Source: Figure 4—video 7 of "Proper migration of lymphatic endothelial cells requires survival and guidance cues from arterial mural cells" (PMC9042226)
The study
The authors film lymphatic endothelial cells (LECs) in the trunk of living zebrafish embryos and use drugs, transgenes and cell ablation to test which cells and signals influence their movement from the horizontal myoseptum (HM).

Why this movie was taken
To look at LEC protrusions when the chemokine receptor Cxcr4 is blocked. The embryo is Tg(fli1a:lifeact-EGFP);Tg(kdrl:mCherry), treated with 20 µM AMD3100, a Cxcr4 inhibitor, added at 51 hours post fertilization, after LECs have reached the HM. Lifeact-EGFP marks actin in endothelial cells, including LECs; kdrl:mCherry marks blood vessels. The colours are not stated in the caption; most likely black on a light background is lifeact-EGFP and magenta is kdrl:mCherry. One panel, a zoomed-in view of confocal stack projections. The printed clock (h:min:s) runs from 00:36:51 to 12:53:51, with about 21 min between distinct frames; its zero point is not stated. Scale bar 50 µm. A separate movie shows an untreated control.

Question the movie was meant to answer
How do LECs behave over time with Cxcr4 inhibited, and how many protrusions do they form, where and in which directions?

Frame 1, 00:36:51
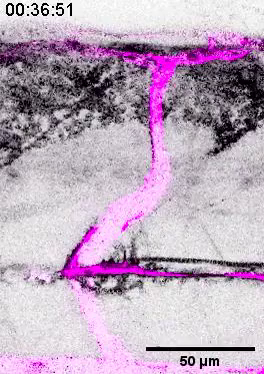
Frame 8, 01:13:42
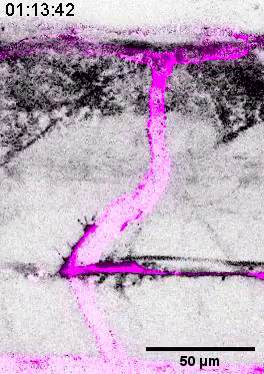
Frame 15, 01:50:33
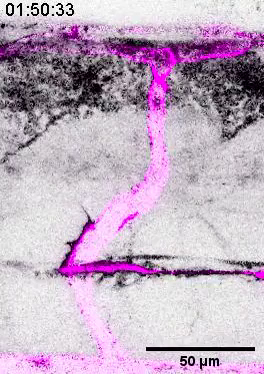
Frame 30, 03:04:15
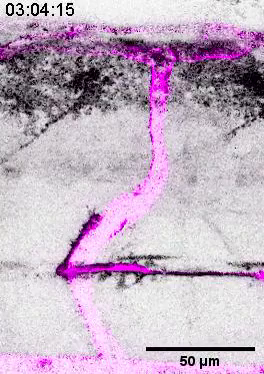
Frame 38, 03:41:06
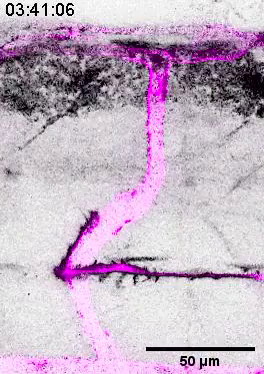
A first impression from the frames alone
Wall features at three levels all drift ventrally, opposite to the flank LEC's advance. Frames: besides the two features already noted, a kdrl-bright streak on the far wall of the oblique segment shifts ventrally by roughly 5-6 µm from 00:36 to about 04:17, then fades. So endothelial features at three heights move net ventrally while the LEC on the same vessel edges dorsally. Established: endothelial cells in some vessels migrate against flow, and arterial intersegmental flow normally runs dorsally. Inference: the wall may be moving as a counter-current sheet beneath the LEC. If the LEC adheres to endothelium, a retrograde substrate could reduce its net advance, which would be a mechanical contribution to slow migration separate from lost chemokine guidance.

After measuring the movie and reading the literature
Some artery wall cells creep downward beside lymphatics
In one drug-treated fish, patches in a small artery's wall slid slowly down while a lymphatic cell edged up, but only about half of the wall features followed across four fish moved this way, and no effect on the lymphatic cell was shown.

What could not be tested comes first: no movie images blood flow, LEC-wall adhesion or paired LEC and wall speeds, and nuclei are marked only in video 10. Artery identity here is inferred from the vessel's join to the aorta. Any cause or mechanism is therefore untested.

What is seen is narrower than a moving sheet. In this vessel 2 of 3 wall features move ventrally beyond drift: a dorsal oval by 12.5 µm and a ventral streak by 16.3 µm, against landmark shifts of about 3 µm. The oblique streak moves about 4 µm, largely in one jump, and one tracker found no trend. The LEC tip rises about 14 µm.

Across four embryos, 10 of 19 features move ventrally: 8 of 13 with AMD3100 and 2 of 6 in controls, two embryos each. The others are still or move dorsally, including all three on the third vessel of this embryo, the left cell of the second AMD3100 embryo, and control cells with -8.0, -5.9 and -5.5 µm. Neighbouring features differ, which argues against one continuous sheet. The treated and control counts differ, but they are nested in two embryos per group and hand-picked, so a drug effect is neither shown nor excluded.

The ventral movement fits ordinary arterial remodelling. In arterial intersegmental vessels, endothelial cells turn ventral and are joined by cells from the dorsal vessel (PMC8918813), and most polarise against flow. One paper finds no arterial migration, and PMC8918813 finds speeds near zero by 40 hpf. What remains new is only that some features here still move 1-2 µm/h after 51 hpf, beside LECs.

The drag idea is weakly opposed. In one vessel of a second AMD3100 embryo an LEC ends far above a wall cell that moved ventrally, in about 3.5 h by eye. This is one vessel, on opposite walls. In one control vessel the wall is still and the LEC climbs well, which would fit drag. Neither decides it.

The source paper's Figures 4, 4 supplement 1 and 5 and the passages I read measure LECs, not wall cells. The observation stands for this vessel, is a late case of a known behaviour, and gives no support to a mechanical cause of slow LECs.

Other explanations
A) Retrograde wall drags on and slows the LEC (about 0.05 as main cause; untested as a minor one). For: opposite directions at similar speed in this one vessel; in 1 control vessel the wall is still while the LEC climbs well. Against: on 1 of 1 vessel checked, AMD video 4 right, the LEC tip ends at y 36 px, well above the wall cell, which went 76->88 px ventrally; by eye the climb takes ~3.5 h. The automatic tip trace missed the thin tip until late, so the speed is visual, and the cells lie on opposite sides of the vessel. Step coupling here rho -0.40, p 0.14, using a failed front detector, so no evidence either way.
b) Stage drift or growth (about 0.05): landmarks move ~3 µm, clear features 12-26 µm. In control video 6 the HM estimate shifts ~9 px, so its corrected shift is smaller (+11.0 µm).
c) Reporter patches fading and reappearing, or nuclear movement inside still cells (about 0.2; about 0.4 for the oblique streak).
d) AMD3100 increases ventral drift (about 0.2): 8 of 13 against 2 of 6 features, but these are nested in 2 embryos per group and chosen by eye, so untested.

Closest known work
Nearest: PMC8918813 (opened in passages). Same: in arterial ISVs, endothelial movement reverses to ventral (average -0.6 µm/h) and cells enter from the DLAV in 60% of aISVs. Differs: 26-44 hpf, near zero by 40 hpf; no LECs, no AMD3100. Left as new: some features still moving at 1-2 µm/h after 51 hpf, beside LECs.
PMC6737902 (opened): aISV cells polarise ventrally, against flow, and stay or move slightly ventrally (~32-54 hpf); no LECs.
PMC6294260 (opened): venous cells migrate upstream, arterial ones do not; conflicts in part.
PMC4275597 (not opened; abstract opening): cxcr4a-dependent backward migration of arterial-fated tip cells in fin.
PMC9042226 (source, opened): LECs climb aISVs; no wall-cell tracking in what I read.

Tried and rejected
Automatic front detection gave implausible jumps; kymographs used instead. Centroid tracker lost the oblique streak; axis-based measure used, both reported. The earlier +16.3 px for the left cell of AMD video 4 was capture by the arriving LEC; re-tracking shows almost no shift. The control video 6 vessel 3 tracker drops back after image 13. Threshold LEC-tip trace in video 4 misses the thin tip. Micrometre values for videos 4 and 10 are approximate (no scale bar seen). My first version said ventral drift was in 3 of 3 embryos without giving the feature count and omitted the dorsal shifts in controls; corrected. Searches for LECs moving opposite to arterial cells found no direct report.

